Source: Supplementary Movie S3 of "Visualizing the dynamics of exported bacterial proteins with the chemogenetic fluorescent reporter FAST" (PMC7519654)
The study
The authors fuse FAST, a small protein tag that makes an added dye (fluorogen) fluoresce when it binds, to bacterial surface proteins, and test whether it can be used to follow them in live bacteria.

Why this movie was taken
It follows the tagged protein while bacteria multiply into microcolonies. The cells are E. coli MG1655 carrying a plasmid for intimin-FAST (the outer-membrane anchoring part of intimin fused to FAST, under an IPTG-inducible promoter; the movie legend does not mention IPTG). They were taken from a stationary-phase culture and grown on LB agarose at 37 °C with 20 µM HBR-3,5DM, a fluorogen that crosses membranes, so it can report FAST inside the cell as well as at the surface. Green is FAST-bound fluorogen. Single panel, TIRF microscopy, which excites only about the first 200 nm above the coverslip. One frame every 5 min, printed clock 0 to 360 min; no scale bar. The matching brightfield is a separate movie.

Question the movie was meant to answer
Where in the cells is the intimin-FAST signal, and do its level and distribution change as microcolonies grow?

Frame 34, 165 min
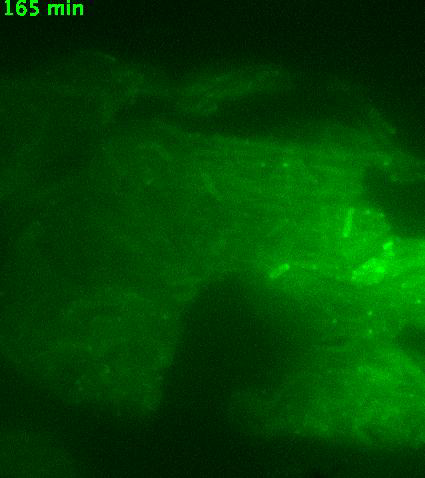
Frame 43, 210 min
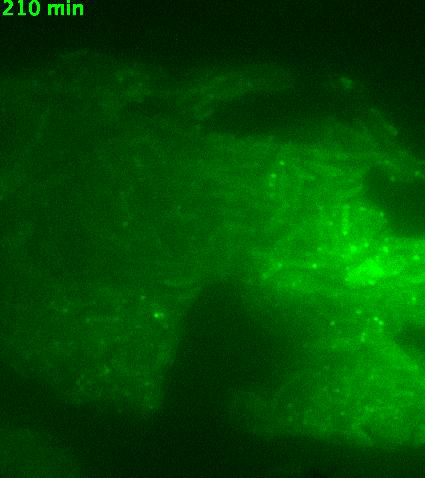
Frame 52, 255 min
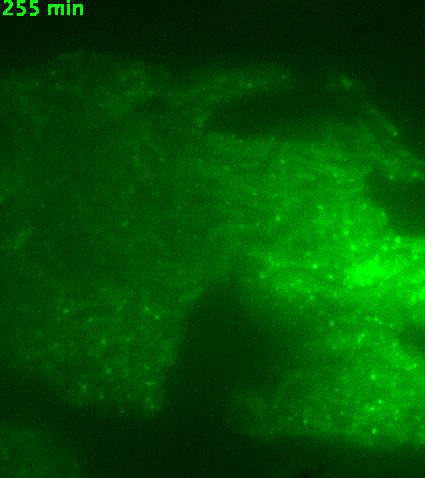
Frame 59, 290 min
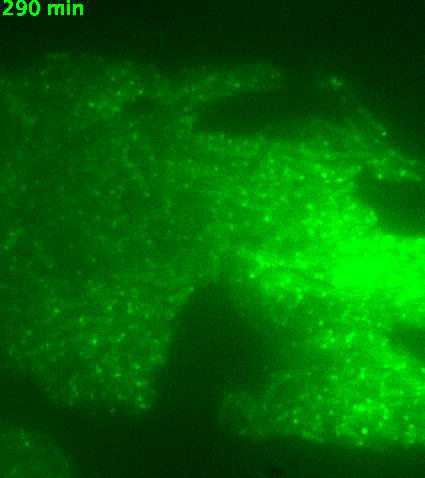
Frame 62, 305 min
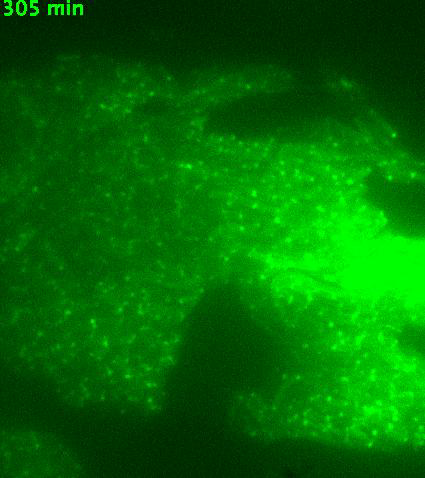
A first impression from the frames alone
Two uniformly bright rods appear to resolve into end spots. Seen: a compact bright rod in the right-hand colony at 185 min is replaced by two or three close spots at 195 min, which remain at 205-225 min. The central-edge rod, bright along its body from about 130 min and brighter at one end by 185-195 min, fades by 210 min and leaves small spots near its former ends to about 275 min. Inference: the spots may be what is left when a high-signal cell loses its diffuse pool, through condensation to the poles, leakage or partial lysis. This would be a single-cell route to the layer-wide pattern. The 185 min image is displaced, so identity across that step needs checking.

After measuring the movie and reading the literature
Six bright cells fade; few leave end spots
Six unusually bright bacteria that I followed all dimmed after about three hours, but at most three kept brighter dots at an end, the dots did not gain the light the body lost, and the dimming coincides with an imaging shift, so the cause is untested.

The first reader saw two bright rods give way to end spots and suggested that a cell loses its diffuse pool, by condensation or leakage, leaving spots at its poles, as a single-cell route to the layer-wide pattern.

The cause cannot be tested here: there is no viability dye, no depth information and only one frame per 5 min. What can be tested supports half of the observation.

The central-edge rod is one object from 130 to 230 min. It was already brighter at one end. From 185 to 230 min its body falls from 5040 to 364 units and its ends from 2872 to 1128: slower loss at the ends, not transfer to them. Two results cut against a clean story. The body partly returns, to 1987 at 245 min, and a simpler line profile shows only one end standing out at 225 min. The ends' later rise comes while spots appear all over the layer.

The right-hand rod does not match the description. It appears at 170-175 min already with two maxima, fills, then narrows to a close doublet 0.7 µm apart. Two nearby spots were there from 130 min, before the rod, and its brightfield identity across 180-185 min is not established (match 0.35, against 0.82 for the central rod).

I followed six bright rods, picked by eye. All six dim by 225 min, but ends outlast the middle in at most three; in the other three everything fades together. Fading to end spots is therefore not the rule even among bright rods, and nothing here makes it the route to the layer-wide pattern.

All six peak within 175-195 min, around a jump of the fluorescence channel at 185 min (about 10 px left, 8 px back, brightfield still). A change of focus, illumination or cell height is therefore a serious rival. Against it as the sole cause, rods near the same time go opposite ways: the right-edge rod falls while three others brighten. At the one open edge where it can be judged, a brightfield cell stays after the glow has gone. In S1, a V of cells flashes for one frame and leaves one spot, but directly after an out-of-focus frame.

The paper reports polar relocation in stationary phase and shows this field in Fig. S6, without following cells. Earlier intimin labelling found poles through growth. What is left is small: real dimming of six rods, mostly old or unmatched spots, and an open mechanism.

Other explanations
1. Height, focus or illumination change (about 35%). For: the shift and brightening at 185 min, all six peaks at 175-195 min, the central body's partial return at 235-245 min, and the S1 case following an out-of-focus frame. The right-edge rod falls 1372, 790, 401 exactly across the shift. Against: neighbours at the same time behave oppositely (right-edge falls while central, diagonal and right rods brighten), and the central rod brightened steadily for 50 min before the shift. A cell-by-cell tilt would still fit.
2. Condensation of body signal into ends (about 8%). Against: in both named rods spots do not gain as the total falls, and in 3 of 6 rods no end stands out. Signal moving beyond the 200 nm depth is not excluded.
3. Spots of neighbouring cells. Likely for part of the right-hand cluster (about 50%): two spots predate the rod and brightfield identity fails. Unlikely for the central rod (about 10%): the fitted axis is constant.
4. Bleaching alone (under 5%): rods brighten first under the same repeated exposure.
5. Complete lysis: not supported at the one edge cell that can be judged; permeabilisation cannot be told.
6. Selection: rods were chosen when bright, so a later fall is partly expected and no rate can be given.

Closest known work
PMC7519654 (opened, source): same field; reports layer-wide polar signal in stationary phase. Left over: six individual bright rods dimming, at most three with end signal outlasting the body. PMC5814910 (opened, passages): nearest other paper; labelled intimin goes from homogeneous to polar in 45 min in dividing cells, explained by wall growth. Differs: here cells are nearly static and body signal is lost without gain at the ends. PMC3636022 (search abstract only): protein aggregates localise to E. coli poles by diffusion and nucleoid crowding; could underlie lasting end spots. PMC5957405 (search abstract only): asymmetric polar Tsr clusters, like one end brighter.

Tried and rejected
Whole-frame phase correlation for registration: unsafe where cells move locally; replaced by local template matching. Global fluorescence-to-brightfield correlation: clear zero offset to about 135 min, then peaks near 0.06 with inconsistent offsets, unused later; isolated edge cells suggest about -8 px at 185 min and about 0 otherwise. Rod model on the right rod drifted onto neighbours after 190 min; discarded, with profile and peak list used instead. S1 V mask was not moved with the colony, so only the panels count. My earlier reading that peaks were widely staggered is withdrawn: all six fall within 175-195 min.

